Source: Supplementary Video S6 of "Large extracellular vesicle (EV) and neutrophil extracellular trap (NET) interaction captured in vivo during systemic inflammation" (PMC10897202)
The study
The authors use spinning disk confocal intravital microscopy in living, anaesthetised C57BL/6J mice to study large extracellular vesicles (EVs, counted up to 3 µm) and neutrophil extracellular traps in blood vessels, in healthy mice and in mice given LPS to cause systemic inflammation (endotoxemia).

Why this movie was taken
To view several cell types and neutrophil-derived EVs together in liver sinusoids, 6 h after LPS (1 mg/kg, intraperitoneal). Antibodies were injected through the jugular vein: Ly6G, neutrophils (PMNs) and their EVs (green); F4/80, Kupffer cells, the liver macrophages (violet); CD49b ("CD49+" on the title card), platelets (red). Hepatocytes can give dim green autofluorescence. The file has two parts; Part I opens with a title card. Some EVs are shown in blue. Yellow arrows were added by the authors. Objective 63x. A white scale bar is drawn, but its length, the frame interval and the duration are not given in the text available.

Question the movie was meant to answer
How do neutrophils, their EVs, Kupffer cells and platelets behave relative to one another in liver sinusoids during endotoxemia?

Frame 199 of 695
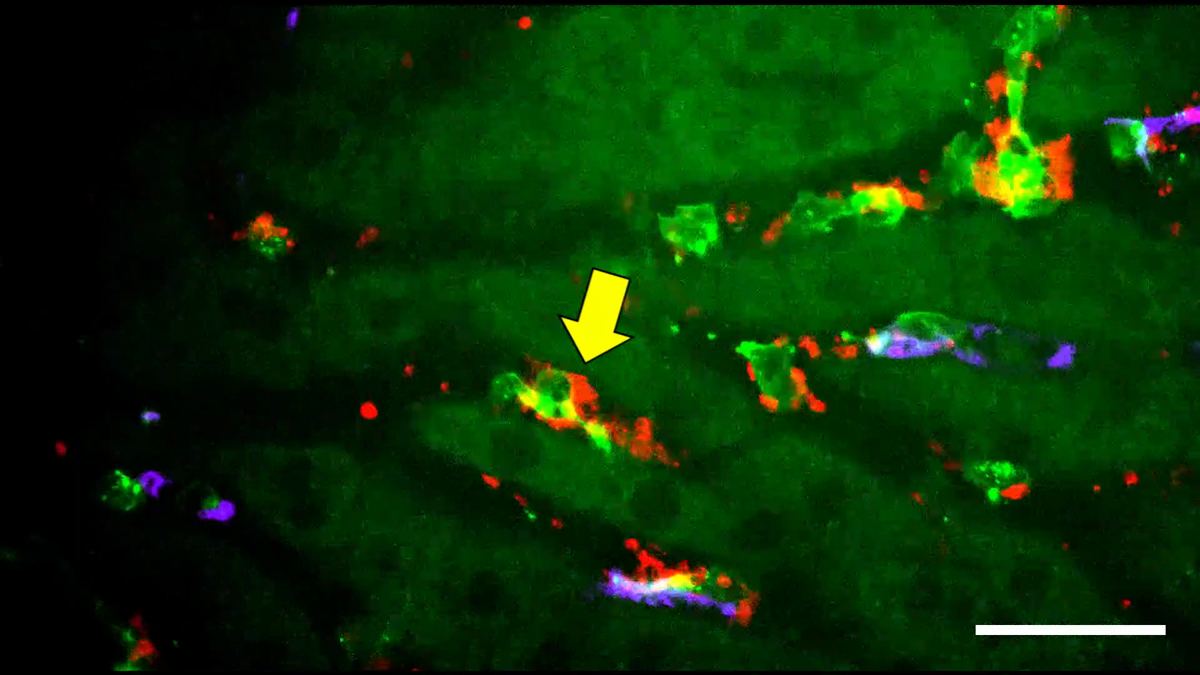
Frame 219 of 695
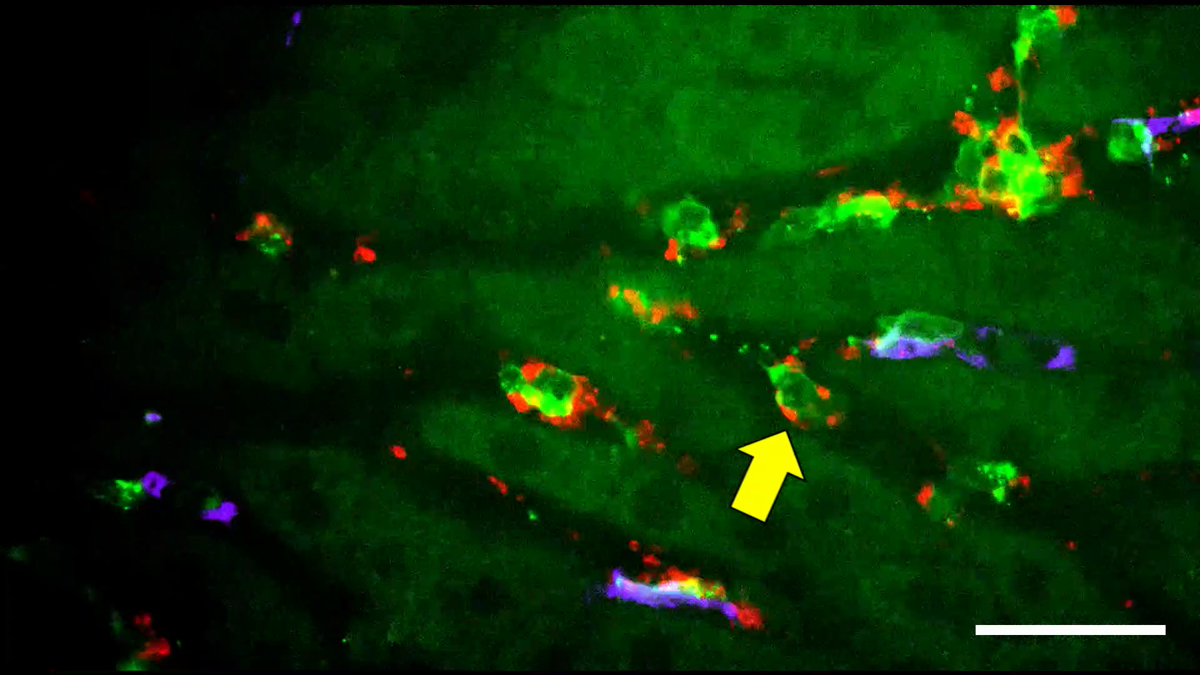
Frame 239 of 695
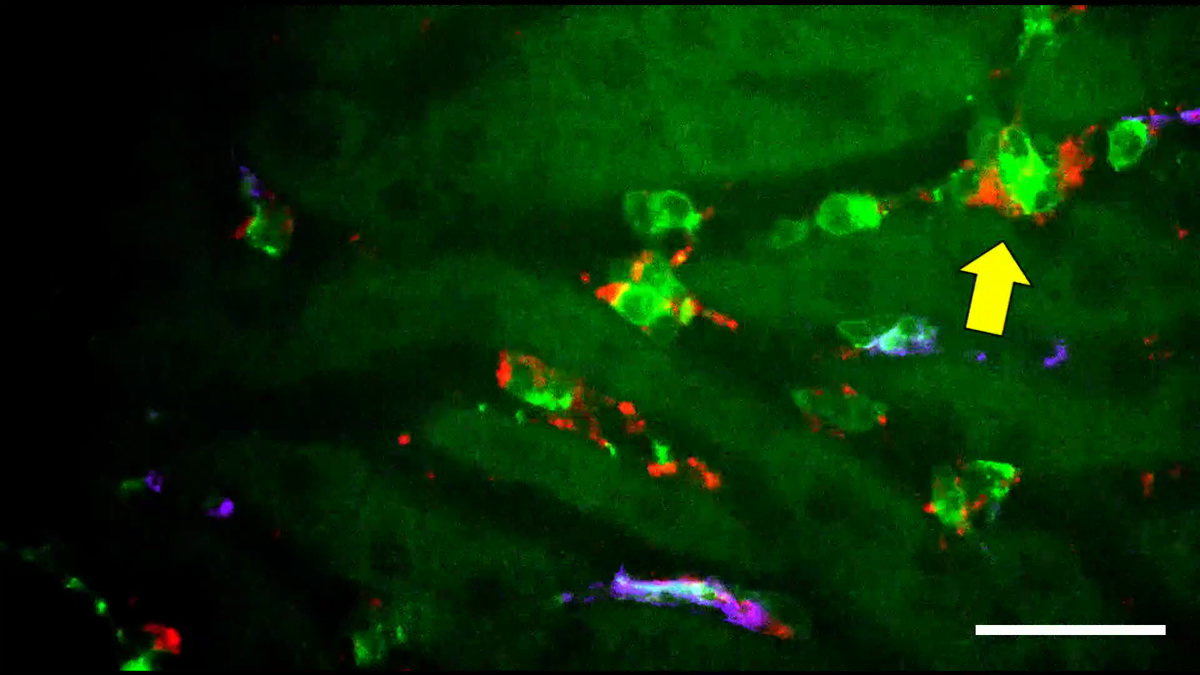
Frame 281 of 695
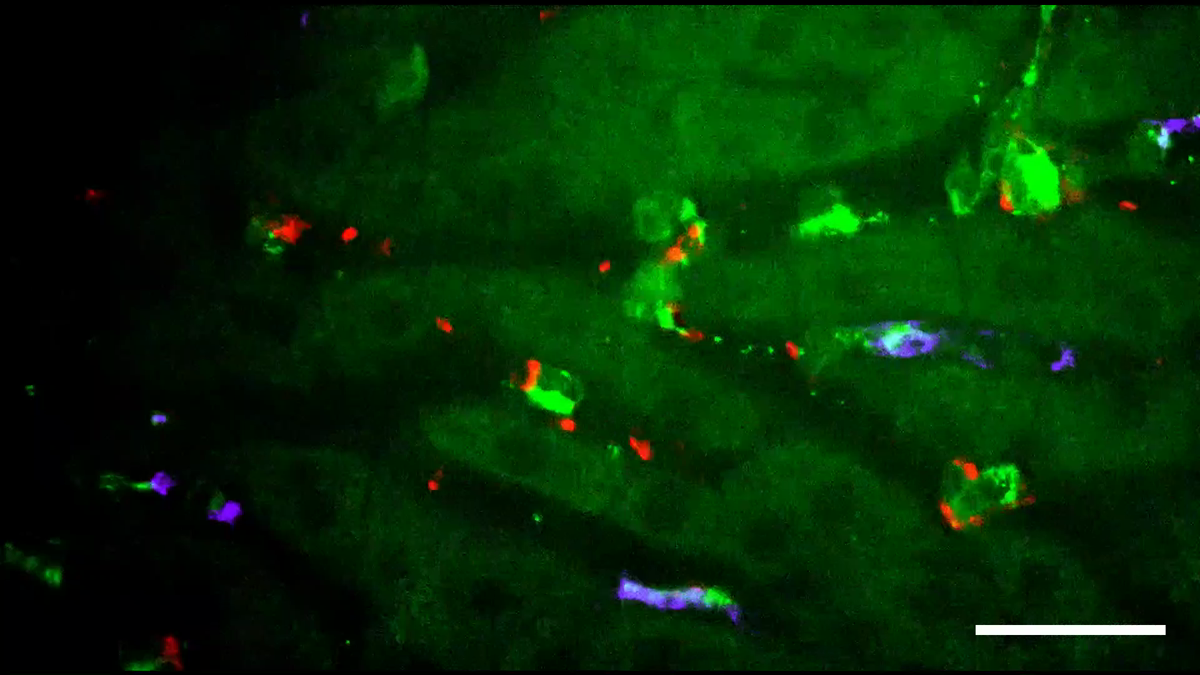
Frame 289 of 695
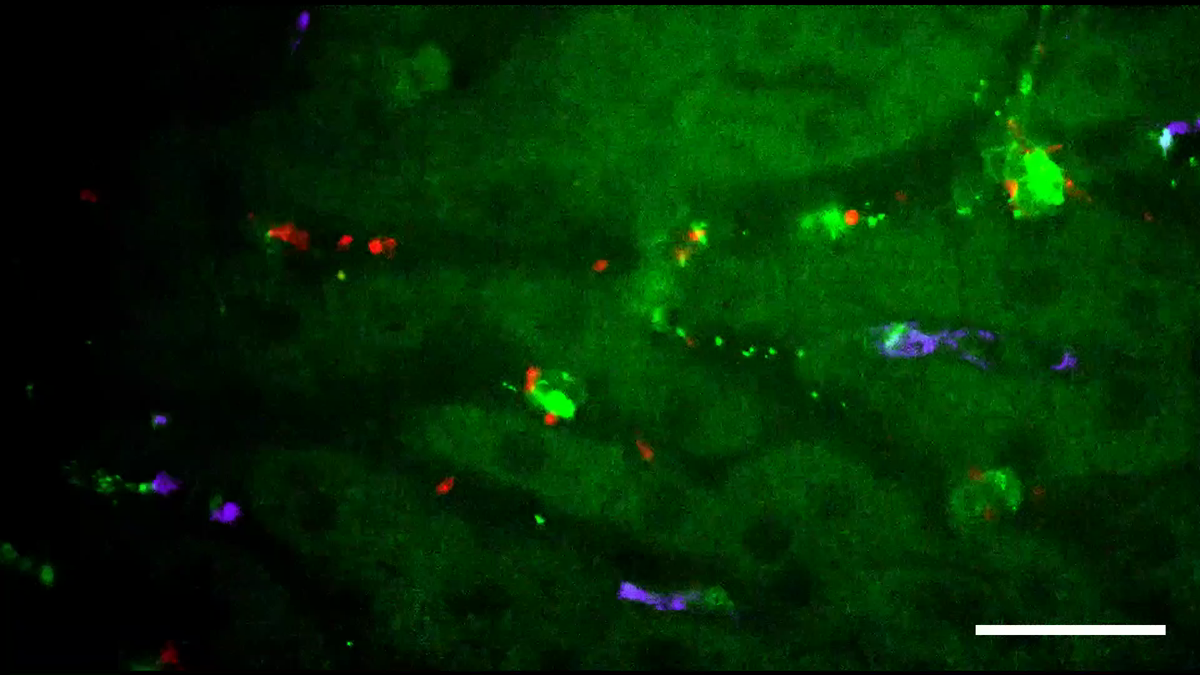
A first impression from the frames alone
Ly6G puncta mark where the neutrophil had been, as a main row plus sparse specks on its side path. Seen: the neutrophil's Ly6G-bright corner frays, and beads stay behind while the body moves diagonally away. The row fades and later returns in nearly the same place. By frames 281-289 a few specks also lie off the main row, close to where the cell body sat around frame 219. Established: migrating neutrophils can leave retraction fibres and migrasomes. Inference: the cell may leave an adhesion footprint that records its route, including the turn. Such wall-fixed particles would be a different EV population from free plasma vesicles and could act as local cues for later cells. The side specks are few, so that part is less certain than the main row.

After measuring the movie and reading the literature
Neutrophil leaves fixed beads along its vessel path
In one tracked case in an inflamed mouse liver, a crawling white blood cell shed a row of small beads that stayed in place, which is a known behaviour; that the beads also mark its turn rests on two specks, only one of which passed a test of not being there beforehand.

What this rests on comes first: one neutrophil, four row positions, two side specks. The test the first reader proposed, puncta on path versus chance, cannot decide here, because the cell swept about 81% of the sinusoid area in view. Prior absence could be shown for only one row bead and one side speck.

With that said, the main observation holds. A platelet-decorated neutrophil enters from the upper left and slides diagonally down a sinusoid. Its Ly6G-bright rear frays into beads that remain where they were left. One is separate by frame 185, the rest by 219. The rightmost site scored 6-9 before the cell reached it and 44-77 once exposed.

The fading and return of the row is optical. Bead-free hepatocyte texture loses and regains its likeness to the last frame over the same interval (0.85, 0.48, 0.91 at frames 211, 257, 281). The leftmost bead is last to fade and first to return, as a tilted row would be. Spacings before and after agree within 2 px, about 0.5 um. The beads do not drift with flow, and they outlast the visible cell.

The turn is weaker. Both side specks lie where the cell had been. s2 was absent at frames 201-213, apart from one noise-level score, when texture on one side of the path matched the final plane at 0.83-0.90; a second texture box was uninformative. s1 cannot be tested, since focus was wrong before the cell came and the cell covered it when focus was right. Shedding of neither was seen. Platelets did not linger at beads, and no cell was seen to follow them: the cue idea is untested.

A similar deposit occurs in 1 of 3 other movies opened, one event in Video S4. S3 and S5, viewed as sheets, show wall puncta without a resolved depositor. No second turn with beads was found.

The likeliest explanation is shed uropod or retraction-fibre fragments: trails or migrasomes. Membrane identity, detachment, wall attachment and mechanism are inferred; no z-stack or suitable label exists here. The source paper already reports that crawling neutrophils release EVs that adhere at once in endotoxemia and likens them to migrasomes, and its figures show rows of Ly6G+ puncta in sinusoids. LPS-increased Ly6G+ migrasomes in mouse liver are published (PMC11251984), as are neutrophil trails that attract monocytes (PMC7806483). What remains is a single example of a bead layout that may record a turn. I score it low.

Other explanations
1) Still part of a living cell's process. For: a faint pointed tail at frames 219-227; thin fibres could be invisible. Against: beads keep position after the cell has gone. About 0.06 for the row.
2) Pre-existing puncta uncovered by the cell or by focus. For: m1-m3 and s1 have no clean earlier window; side specks appear only at the end. Against: m4 empty at 169-179, s2 empty in focus-matched 201-213, beads seen parting from the rear. About 0.05 for the row, 0.2 for the side specks.
3) Another cell left them: the small upper-left cell fading at 173-195 (could have left m1), the later upper-left cluster, or the Kupffer-associated neutrophil that spreads toward m4 at 251-277. Against: m2-m4 were present by 219. About 0.1 for the side specks.
4) Plasma EVs caught at the wall or NET-bound EVs. No arrival by flow seen; NETs are not labelled here, so not excluded.
5) Registration, saturation or compression artefact: pattern recovered twice, about 60 frames apart. Under 0.02.
True dissolution and re-deposition: rejected in favour of focus.

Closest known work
Nearest: PMC10897202 (source, opened): crawling neutrophils shed EVs that adhere at once in endotoxemic sinusoids. Same phenomenon; not tracked against a cell's path.
PMC11251984 (opened, passages): intravital liver imaging of Ly6G+ neutrophil migrasomes, increased by LPS, reduced without Tspan9. Same marker, organ, stimulus; the passages read concern coagulation and numbers, not layout.
PMC7806483 (opened, passages): neutrophil trails from detached elongated uropods, imaged in vitro, integrin-dependent, attract monocytes. It cites Lim 2015 and Hyun 2012, which I did not open.
PMC10431918 (text queried, no matching passage; abstract seen): uropod detachment in extravasation.
PMC7617726, PMC9950420 (abstracts only): migrasomes swell on retraction fibres.
Left as new: one example in which beads lie on both arms of a turn, with one of the two side specks shown absent beforehand.

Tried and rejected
Path-versus-chance test: swept area is 81% of the sinusoid, so it cannot decide. Platelets lingering at beads after frame 239: occupancy 0.008 within 8 px, 0.011 at 8-16 px, so no peak at the beads. NE focus box: uninformative. Automatic tracking past about frame 219: merged or lost. First registration script failed; first scale-bar detection was contaminated, redone in a check.
Corrected on recheck: my first draft gave m4 as 50-88 at 213-223 (it is 44-77), the row minimum as <=13 (it is <=14) and the return of m2-m4 as 65-99 (it is 61-99).

